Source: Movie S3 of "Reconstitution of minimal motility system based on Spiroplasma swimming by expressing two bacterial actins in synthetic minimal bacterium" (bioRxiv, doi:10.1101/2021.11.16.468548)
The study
The authors put seven Spiroplasma eriocheiris genes thought to be related to swimming into the genome of JCVI-syn3.0B, a synthetic bacterium that is normally roughly spherical and non-motile. The genes encode fibril, five classes of the bacterial actin MreB (SMreB1 to 5), and a non-annotated conserved protein, SPE_1229. The strain carrying all seven is called syn3Bsw.

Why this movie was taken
To examine the role of each protein, one gene at a time was disrupted in syn3Bsw by nonsense mutations near its start. Phase-contrast microscopy, no fluorescent marker. Eight labelled panels: top row, left to right, syn3Bsw, Delta-MreB1, Delta-MreB2, Delta-MreB3; bottom row, Delta-MreB4, Delta-MreB5, Delta-Fibril, Delta-SPE_1229. "Delta" means that protein is missing. The printed clock runs from 0.0 to 9.7 s over 293 frames (about 0.03 s per frame). Scale bar 3 µm.

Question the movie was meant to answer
How do cell shape and behaviour compare between syn3Bsw and each construct lacking one protein?

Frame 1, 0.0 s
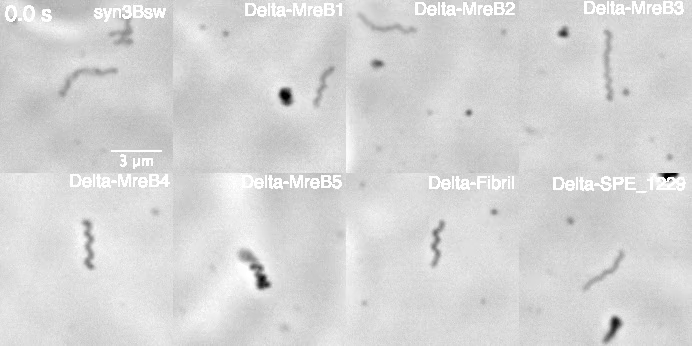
These cells are descendants of JCVI-syn3.0B, a wall-less bacterium bounded only by a membrane, so any shape other than a sphere must be imposed from inside. In Spiroplasma, a ribbon of fibril and MreB filaments runs along the membrane and holds the cell as a helix. Swimming is thought to come from switching the helix's handedness: the junction travels along the body as a kink, and the rotating segments push on the fluid [PMC8432965]. MreB is an ATPase, so its filaments could supply the force, while fibril may act as a scaffold. Removing one protein at a time asks which are indispensable and which the remaining ones can replace.

At the start, every panel contains an elongated, wavy cell, so no single loss has abolished elongation in the cells chosen here, not even loss of fibril. The syn3Bsw cell is bent partway along its length, and the MreB2 and MreB3 mutants are long with shallow waves. The cells lacking MreB4 or fibril are shorter and show regular, tighter turns. The MreB5 mutant looks thick and coiled; one end is pale and blurred, probably because it lies out of focus. Compact dark bodies nearby are probably rounded cells or aggregates. A still frame cannot show whether any helix is switching.

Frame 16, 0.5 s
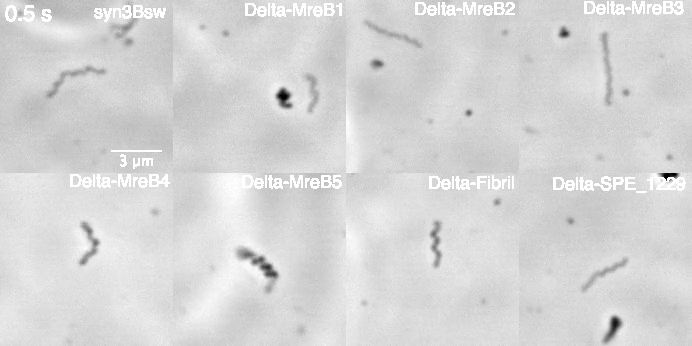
The cells are changing shape within tenths of a second, far faster than growth or large-scale rebuilding of the cytoskeleton would normally allow, so filaments already in place are probably changing conformation. The MreB4 mutant shows it best: one end hooks at about 0.35 s, and by 0.5 s the bend sits at mid-body, as expected if a junction between opposite-handed segments formed at the end and ran inward, although these projections do not reveal handedness. The syn3Bsw cell deepens its bend, briefly hooks one end, then reopens while shifting roughly half a micrometre. The MreB1 mutant also flexes, ending bowed and about 0.7 µm closer to the dark body beside it.

The MreB2 and SPE_1229 mutants bend and straighten more gently, while the MreB3 and fibril mutants stay nearly in place with only subtle wave changes; thermal motion or rolling could explain much of this. The MreB5 mutant pivots and curves, exposing a thin tail, and its regular coils show that loss of MreB5 has not abolished helicity in this cell.

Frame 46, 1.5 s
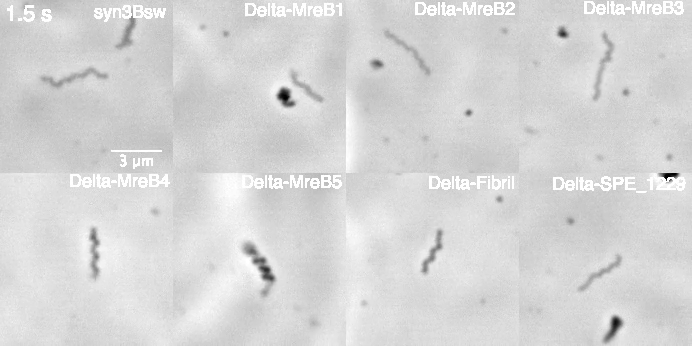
Two mutants now pass bends along their bodies. Without MreB2, the cell hooks its leading end at 1.0 s, the elbow lies about a quarter of the way along at 1.15 s and at mid-body by 1.25 s, and it clears by 1.4 s with the cell lying on a new axis. Without fibril, a bend begins near one end at 1.3 s, passes mid-body within a few hundredths of a second and has nearly reached the other end by 1.5 s. In both, the segment behind the bend lengthens, so a conformational change is probably spreading along filaments already in place, and fibril looks dispensable for this.

The syn3Bsw cell straightens by 0.8 s, then kinks near an end by 1.5 s. The MreB4 mutant goes from its mid-body bend through an S to straight, hooks one end at 1.0 s and straightens again. The MreB3 cell kinks sharply at changing positions, and MreB1 hooks and straightens. SPE_1229 only flexes gently, and MreB5 mostly holds its coil until it swings straighter. MreB2 has also advanced about 1.4 µm end-first, the first sign that bending may propel a cell; the others move less.

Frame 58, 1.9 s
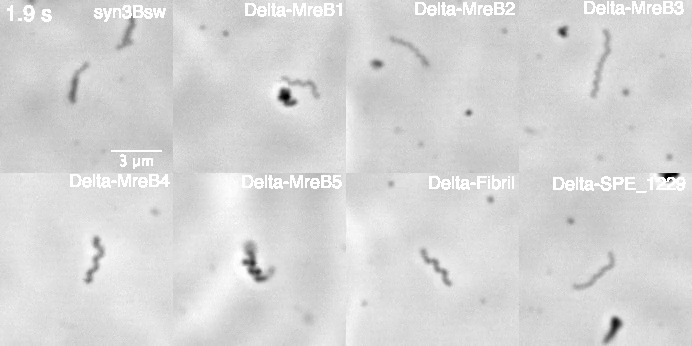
Propagating bends now appear in four mutants within less than half a second. In the MreB3 mutant the bend starts near one end, lies further along at 1.7 s, reaches the opposite end at 1.8 s, and leaves the cell nearly straight. That is several micrometres in roughly 0.2 s, fitting a conformational switch passed along existing filaments better than filament regrowth. The fibril mutant does the same: it hooks one end at about 1.65 s, the fold crosses mid-body by 1.75 s and nears the other end by 1.9 s, and the newly angled segment lengthens until the whole cell is reoriented. Losing MreB3 or fibril therefore does not prevent propagation here, though handedness remains unresolved.

A bend also crosses the MreB1 mutant, from the end beside the dark body to the far end, between 1.7 and 1.9 s. MreB4's C-shape is another travelling bend, moving from the lower third to the upper end. syn3Bsw folds sharply and swings round, its shortened outline probably reflecting overlap or tilt. The MreB5 coil compacts, then opens into an L, though tumbling may contribute. MreB2 and SPE_1229 mainly arc. No cell travels far in this interval.

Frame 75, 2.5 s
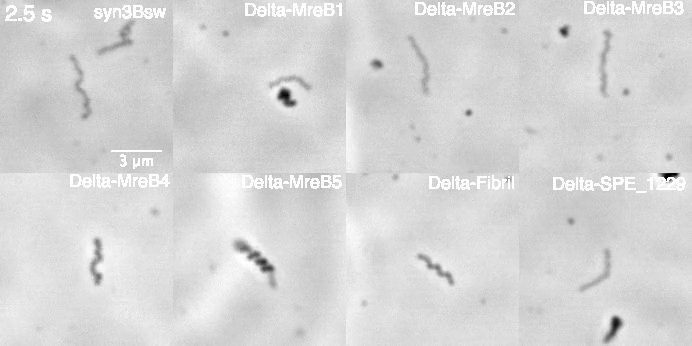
The kink-and-reorient cycle repeats, most clearly without MreB3: by 2.2 s this cell bends near one end, the bend lies near mid-body at 2.3 s and farther along at 2.4 s, and the cell is straight by 2.5 s. The segment behind the bend lengthens along a new axis, so a conformational change is probably passing along the ribbon. At 2.1 s it carries two bends, perhaps a pair of junctions enclosing a switched segment.

Without SPE_1229 a bend also travels: it sits near one end at 1.9 s, passes mid-body at about 2.15 s, lies two-thirds along by 2.2 s and then stays there for about 0.2 s, as if the junction had stalled. The syn3Bsw cell opens from its dark, shortened form through an S at 2.3 s to an extended helix, supporting overlap or tilt over true shortening. MreB2 kinks sharply and straightens while advancing about 1 µm; MreB1 ends arched.

MreB4 stays straight from 2.0 to 2.4 s, then bends abruptly, suggesting intermittent activity. MreB5 straightens but keeps its tight coils; the fibril mutant barely changes.

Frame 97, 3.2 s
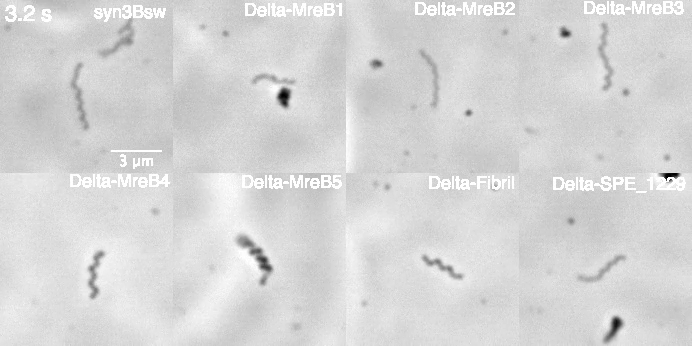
The MreB1 and MreB2 mutants now move as well as bend. MreB1 slides end-first past the stationary dark body, about 1.4 µm in 0.7 s, hooking its leading end as it goes, and MreB2 advances about 1 µm; each travels roughly along its own axis, as propulsion should look, although diffusion also moves thin rods end-first.

The other cells alternate between near-straight pauses and sudden local bends, as expected if switches start intermittently. The fibril mutant stays straight until 2.7 s, hooks one end at 2.8 to 3.0 s, then straightens along a shallower axis. The SPE_1229 bend runs back to the end where it began and the cell straightens by 2.6 s, so a switch can probably reverse; after a pause, a new elbow appears at 3.0 s, slides within 0.1 s to about the same place as before, and stays.

syn3Bsw hooks, straightens and bends again. MreB4 hooks one end at 2.7 s, then a second bend runs from the other end through the body by 2.9 s. In MreB2 an elbow at 3.1 s broadens into an arc, while MreB3 bends repeatedly. The MreB5 coil bunches toward its thin tail at 2.8 to 3.1 s, then reopens with its turns intact, so the helix probably folded or tilted rather than came apart.

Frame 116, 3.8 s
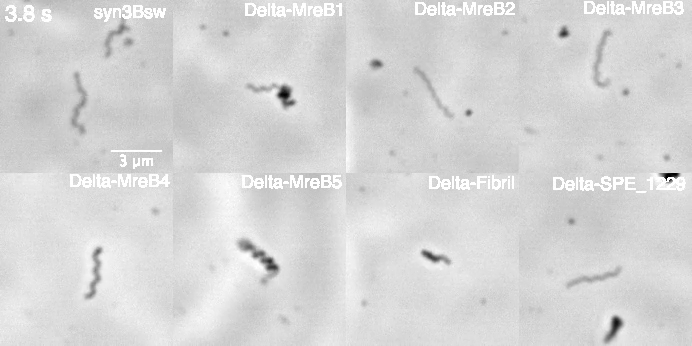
Without MreB2, the remaining proteins drive another bend along the body: this cell hooks one end at 3.3 s, the elbow reaches mid-body by 3.4 to 3.5 s, lies near the other end at 3.6 s and is gone by 3.8 s. The segment behind it lengthens along a new axis, leaving the cell straight but reoriented. That is about 3 µm in roughly 0.4 s. The bend again starts at the leading end and runs rearward while the cell gains about 0.8 µm, the arrangement described for swimming Spiroplasma [PMC8432965].

The fibril mutant folds much more strongly than before, from an end hook to an L by 3.4 s, then into a short, dark form at 3.7 s. One arm has probably overlapped or tilted toward the viewer rather than shortened. The SPE_1229 elbow, parked until 3.5 s, slides back to the end it came from and the cell straightens by 3.7 s.

syn3Bsw straightens and kinks again, and its neighbour also bends. MreB1 bends and ends with one tip against the dark body, a contact that could restrain it. MreB3 finishes hooked at one end, MreB4 bends briefly, and MreB5 curves while keeping its coils.

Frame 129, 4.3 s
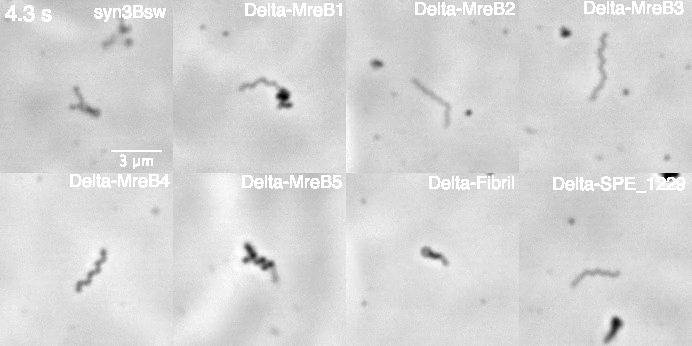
Without MreB4, the remaining proteins pass another bend along nearly the whole cell. The helix is straight at 3.9 s, kinks toward one end at 4.0 s, carries the elbow near the other end by 4.1 s, and then straightens along a new axis. That speed again suggests conformational switching in existing filaments. The MreB5 coil does something similar more slowly: it bunches beside its tail at 3.9 s, the bunch lies near mid-body at 4.0 s, and by 4.3 s the fold is close to the opposite end, giving a branched outline. That end, pale and blurred until now, comes into focus as a narrow dark arm.

MreB3's hook also moves inward before a second bend starts at the same end. MreB1 bends from its free tip toward the dark body. In MreB2, by contrast, an elbow starts at one end, advances about a third of the length and then lingers, so a junction may slow or pause. In SPE_1229 a bend appears near one end at 4.15 s, crosses to about two-thirds along within 0.1 s and lingers there as an arch.

In syn3Bsw, bends approach mid-body from both ends and the cell folds into a lasting Y, probably overlapping arms. The fibril mutant stays folded.

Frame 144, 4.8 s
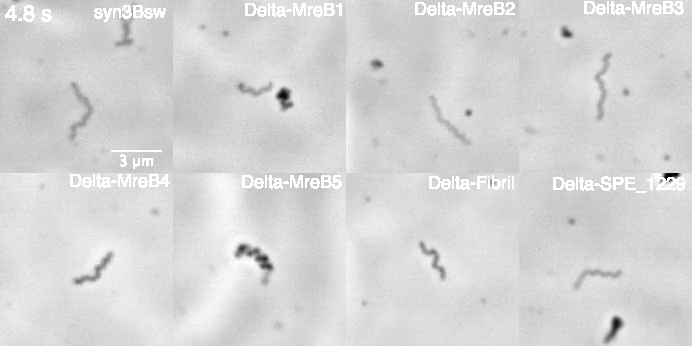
The folded cells reopen without losing their turns, so the internal ribbon has held the helix through tight bending. The fibril mutant passes from its dark compact form through a small loop at 4.4 s and an end hook to an extended helix by 4.8 s, confirming overlap or tilt rather than shortening. syn3Bsw likewise unfolds from its Y through a closed loop at 4.6 s to a single elbow. The MreB5 mutant's apparent branch merges into one arched coil by 4.4 s, favouring a fold over two cells.

In MreB2 the lingering elbow moves on as the segment behind it lengthens, then a second bend starts from the same, leading end at about 4.5 s; a junction can probably slow and resume. This cell advances about 1.7 µm here, placing it nearly 7 µm from its start, too far for the wander of a passive helix of this kind to explain easily, so it is probably swimming.

MreB4 stays straight, hooks one end at 4.7 s, and carries the elbow near the other end by 4.8 s. MreB3 flexes slightly but shifts about 1 µm along its axis. MreB1 pulls clear of the dark body, so that contact is no permanent tether. SPE_1229 holds its arch.

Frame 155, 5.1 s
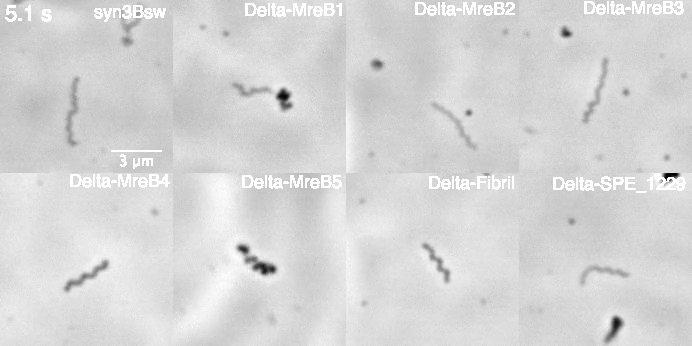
The full set of seven proteins passes a bend off the end of a cell: the syn3Bsw elbow starts near mid-body, moves toward one end through 5.0 s, and leaves the helix straight by 5.1 s. The segment behind it lengthens along a new axis, as expected if a junction swept along an existing ribbon. MreB2's previous bend runs off its trailing end by 4.85 s; that same end then hooks the other way and the new arc moves back toward mid-body by 5.0 s, so switching can probably start at either end of this cell.

Not every bend travels. The fibril mutant hooks one end, then the hook shrinks at that same end, so a switch may have started and reversed, although tilting could look similar. MreB4's elbow reaches its end quickly but stays there until about 5.0 s, while SPE_1229 keeps its bend near one end throughout, perhaps a stalled junction. MreB3 briefly hooks one end and straightens.

MreB5 folds near its pale tail, then opens straighter with coils intact. MreB1's bend shifts toward its free tip as its other tip nears the dark body again. No cell travels more than about half a micrometre here.

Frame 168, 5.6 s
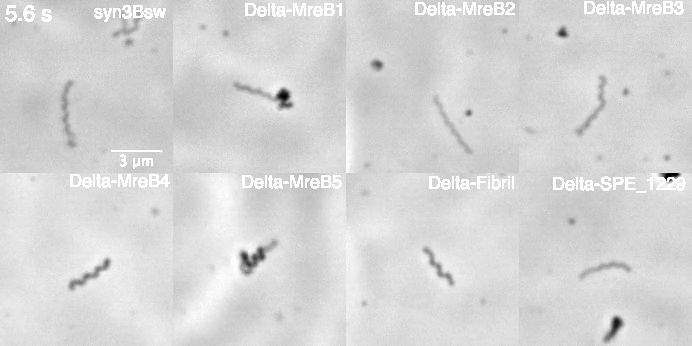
Without MreB5, the remaining proteins again appear to pass a bend along the body. This cell is a nearly straight coil at 5.2 s, bunches at one end at 5.3 s, then sends a pale arm out at a sharp angle. By 5.6 s that arm has lengthened while the original arm has shrunk, so the fold has moved from the tail toward the opposite end with the turns intact. A travelling switch is the likeliest reading, although tilt out of focus contributes to the pale arm.

MreB3 bends near one end, and the elbow advances about a third of the length by 5.6 s while the cell moves almost another micrometre along its axis. SPE_1229's supposedly stalled bend broadens into a shallow arch, so it may be relaxing rather than propagating. MreB2 straightens, bends near one end at 5.4 s and straightens again; MreB1 straightens against the dark body. syn3Bsw ends gently bowed, while MreB4 and the fibril mutant are almost quiet, consistent with intermittent switching.

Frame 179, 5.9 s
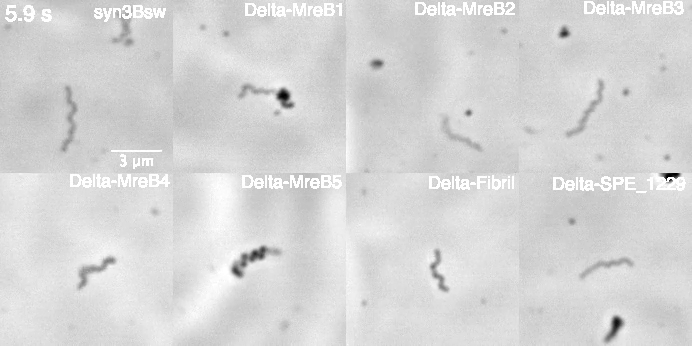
Without MreB2, the remaining proteins pass another bend along most of the cell. The helix is straight until 5.7 s, hooks at one end, and by 5.9 s carries its elbow close to the other end, with the segment behind lengthening along a new axis. That takes about 0.2 s, again fitting a conformational switch in existing filaments.

The full set clears a bend even faster: syn3Bsw's elbow moves from near mid-body toward one end and the cell is straight by 5.8 s. MreB5's fold continues toward the dark end and opens by 5.7 s with its turns intact, supporting a travelling switch, although that end then turns sharply again and may be tilted.

MreB4 and the fibril mutant end their pauses with bends that reorient their bodies. MreB3 straightens after bending near one end. MreB1 flexes, parts briefly from the dark body and returns, so any adhesion is weak. SPE_1229 merely keeps its shallow arch.

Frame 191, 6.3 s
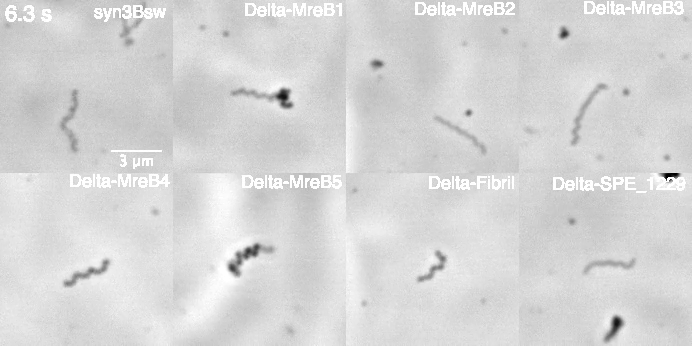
Without fibril, the remaining proteins again pass a bend along much of the cell. This helix holds a shallow mid-body bend until 6.1 s, abruptly folds into a short, dark form, and opens as an angled pair of arms. One arm then lengthens on a new axis while the other shrinks, so the junction has probably moved about half the body in roughly 0.2 s. Loss of fibril therefore repeatedly leaves propagation intact in this cell, although tilt contributes to the dark phase.

In MreB2 the elbow I left near one end moves back through mid-body and clears by 6.2 s; the first junction may have reversed, or a second may have started there. MreB4's bend runs off one end, then its opposite tip turns, suggesting that either end can initiate. In MreB3 a new end hook advances inward as a broad arc.

syn3Bsw kinks near an end, straightens, then bends at mid-body. MreB1's free tip flexes and straightens, SPE_1229's arch deepens only briefly, and MreB5 barely changes.

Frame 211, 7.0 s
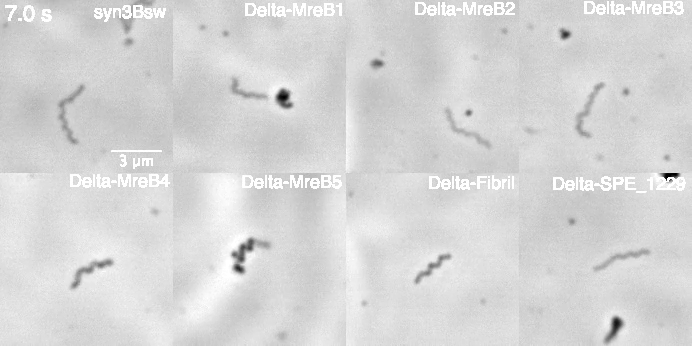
Without SPE_1229, the remaining proteins move another bend along most of the body. As the old arch fades, a bend of opposite sense forms near the other end by 6.3 s and lies just past mid-body by 6.5 s, with the segment behind it lengthening on a new axis. It then stays about two-thirds along until 6.8 s, close to where earlier bends in this cell stalled, before it nears the far end and opens out by 7.0 s. The ribbon may have a local obstacle there, or the cell may touch the glass.

The fibril mutant's short arm disappears by 6.6 s and the helix stays straight, supporting my reading that its junction ran off the end. MreB3 clears one bend, then hooks the opposite end. MreB2's end hook lingers before passing mid-body between 6.8 and 7.0 s. In syn3Bsw, a bend creeps inward over about 0.5 s, so junction speed varies even with all seven proteins.

MreB4 bends again, MreB1 parts from the dark body and kinks, and MreB5, quiet until 6.8 s, briefly compacts and reopens with its turns intact.

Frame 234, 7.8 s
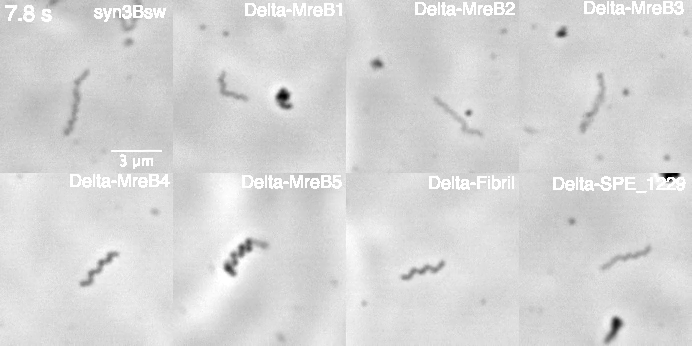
MreB3 clears a bend while a second one forms: the first moves from mid-body into the lower third by 7.4 s and runs off the lower end by 7.6 s, and meanwhile the opposite end curves and that bend creeps inward. Two junctions can therefore probably occupy one ribbon, each started separately. Without SPE_1229, an elbow forms at 7.3 to 7.4 s, reaches about mid-body and is gone within a tenth of a second, too briefly to tell whether it swept off the end or relaxed.

syn3Bsw relaxes through a broad arc, then bends one end and afterwards the other. MreB2 stays straight and slips back about 0.9 µm, then sends an end hook about a third of the way inward, so its earlier advance has stopped. MreB4 folds briefly and recovers its regular turns.

MreB1 moves about 1 µm farther from the stationary dark body while flexing, resuming its earlier heading; weak propulsion is possible, though diffusion could do this. The fibril mutant rests until 7.6 s, then reorients without a resolved kink; MreB5's terminal bend slowly opens.

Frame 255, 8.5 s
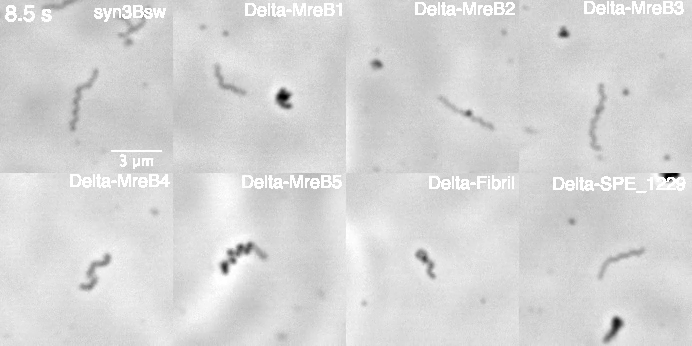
Without MreB3, the remaining proteins again pass a bend along most of the cell: the helix is straight at 8.0 s, then the elbow sits in the upper third, at mid-body and in the lower third by 8.3 s, and has nearly cleared by 8.5 s. MreB2 clears a similar bend from mid-body, then flicks the same end the other way and straightens.

The MreB5 coil kinks nearer its dark end at 8.1 s, bunches at its pale tail by 8.2 s and reopens along a new axis. This apparent travel runs opposite to the earlier fold, so switching can probably start from either end here, though tilt blurs the tail.

The fibril mutant abruptly folds at 8.1 s and stays compact, with a small loop at 8.5 s. In syn3Bsw an end hook creeps inward, MreB4 ends as an S, and SPE_1229's bend moves toward one end and lingers. MreB1 flexes but gains no further distance, weakening my suggestion of propulsion.

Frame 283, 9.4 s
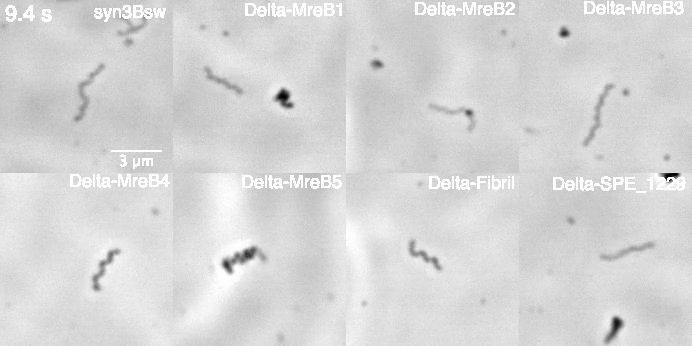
Every helix that bent over this interval kept its turns, so the ribbon inside can flex repeatedly without visibly coming apart. The fibril mutant shows this best: its compact loop springs open within about 0.1 s, its elbow is gone by 8.9 s, and it pauses until one end hooks again at 9.4 s. syn3Bsw clears its upper bend by 8.9 s, then bends from mid-body toward the opposite end.

SPE_1229 straightens, bends the other way into a V at 9.1 to 9.2 s and opens again, without a clear sweep. MreB3 hooks its ends alternately before straightening; MreB1 folds tightly, then extends. MreB4 leaves its S and keeps only a bend near one end, while the MreB5 arch slowly flattens.

MreB2 stays crooked from 8.8 s around a stationary speck, so a snag could be holding this bend rather than a paused junction. No cell travels far in this interval; even MreB1 and MreB2, which moved farthest earlier, now bend almost in place.

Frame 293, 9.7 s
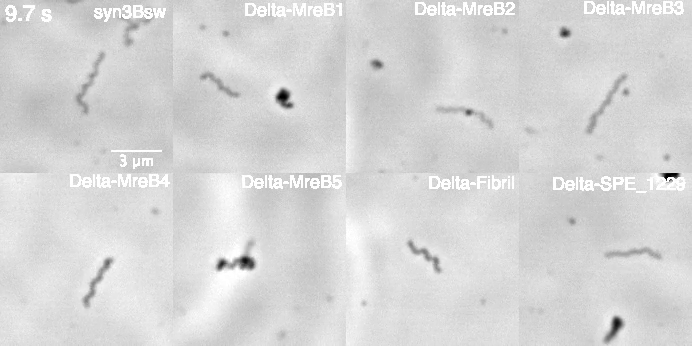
Without MreB4, the remaining proteins pass one last bend along the cell. The bend leaves the upper tip, nears the lower end by about 9.6 s, and the helix is straight by 9.7 s. In syn3Bsw the bend also moves from the upper part toward the lower end as the upper segment lengthens. The fibril mutant's hook shrinks in place, more like a switch that reversed than one that spread.

The MreB2 cell opens its elbow and shifts about half a micrometre past the stationary speck, so any snag there was loose. MreB5 bunches at its tail, which reappears at a new angle. MreB1 folds its free tip and reopens, MreB3 straightens, and SPE_1229 bends mildly.

In these cells, then, no single loss abolished helicity, bending or bend travel. The MreBs probably substitute partly for one another: in the same host, MreB1 or 4 paired with MreB2 or 5 is enough for force generation, with fibril and MreB3 not essential [PMC13310574]. MreB1 and MreB2 end about 6 and 7 µm from where they started and probably swam for part of the time, while syn3Bsw ends near its start. One main cell per strain cannot rank them.

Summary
These wall-less cells are held as helices by the Spiroplasma proteins, presumably an internal filament ribbon. Bends cross the body in about 0.1 to 0.5 s, often near 10 µm/s, like kinks measured in another mycoplasma given Spiroplasma genes [PMC9663586]. That is too fast for growth; existing filaments probably change conformation, with ATP-hydrolysing MreB as likely motor. Handedness is unresolved, so calling the bends junctions remains an inference.

All eight main cells bent repeatedly, kept their turns and passed bends along the body: fibril at 1.3 to 1.9 s, MreB1, MreB3 and MreB4 at 1.7 to 1.9 s, MreB2 at 1.0 to 1.4 and 3.3 to 3.8 s, SPE_1229 at 1.9 to 2.2 s, syn3Bsw by 5.1 s, and less cleanly MreB5 near 5.6 s. Pauses and in-place bends came between.

Travel differed. MreB2 moved nearly 7 µm end-first in the first 4.8 s, then stopped advancing; MreB1 ended about 6 µm from its start. MreB3 moved about 3 µm between 4.3 and 6 s. syn3Bsw ended close to where it began; the others moved about 1 to 2 µm.

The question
In shape, every mutant remains helical like syn3Bsw (0.0 and 9.7 s). The MreB1, MreB4 and fibril mutants are shorter, about 2 to 2.5 µm against 3 to 3.6 µm for syn3Bsw, MreB2 and MreB3; MreB4 and fibril show the most distinct turns, and MreB5 looks thicker and darker. In behaviour, every mutant bends, reopens and passes bends, so none of the seven proteins is individually indispensable for helicity or bending in these cells. This fits work in the same host showing that MreB1 or 4 with MreB2 or 5 suffices for force, with fibril and MreB3 not essential [PMC13310574]. Bends are hardest to follow in MreB5, whose coil bunches and tilts, and tend to stall partway in SPE_1229. One chosen cell per strain cannot show how common helices are, rank the proteins or establish typical swimming speed.

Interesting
First, MreB2's advance looks like swimming. Bends at 1.0, 3.3, 4.0 and 4.5 s began at its leading end and ran rearward, as in Spiroplasma [PMC8432965], while it moved about 1.4 µm/s; wander of nearly straight cells here predicts only about 1 µm over that time. Nearby specks stayed still, arguing against stage drift but not local flow. Confidence that it is propelled is moderate; that losing MreB1 or MreB2 improves swimming, low. Track many cells per strain, with energy-depleted controls.

Second, bends can start at either end, linger or retreat: the MreB5 fold moved opposite ways near 5.6 and 8.2 s, MreB2 started arcs from its rear end after 4.8 s, and the SPE_1229 bend ran back to its origin at 2.5 and 3.6 s. Switching may be reversible and its polarity not fixed. Confidence is moderate, since tilt can mimic this. Fast three-dimensional imaging of handedness, with one pole labelled, would test it.

Third, SPE_1229 bends repeatedly halted about two-thirds along the same cell (2.2, 3.1, 4.2 and 6.5 s). A local ribbon defect, contact with the glass, or loss of a protein that helps junctions pass could each explain it. Confidence is low with one cell, and syn3Bsw also slowed a bend at 6.5 to 7 s. Map stall positions across many cells and restore the gene.

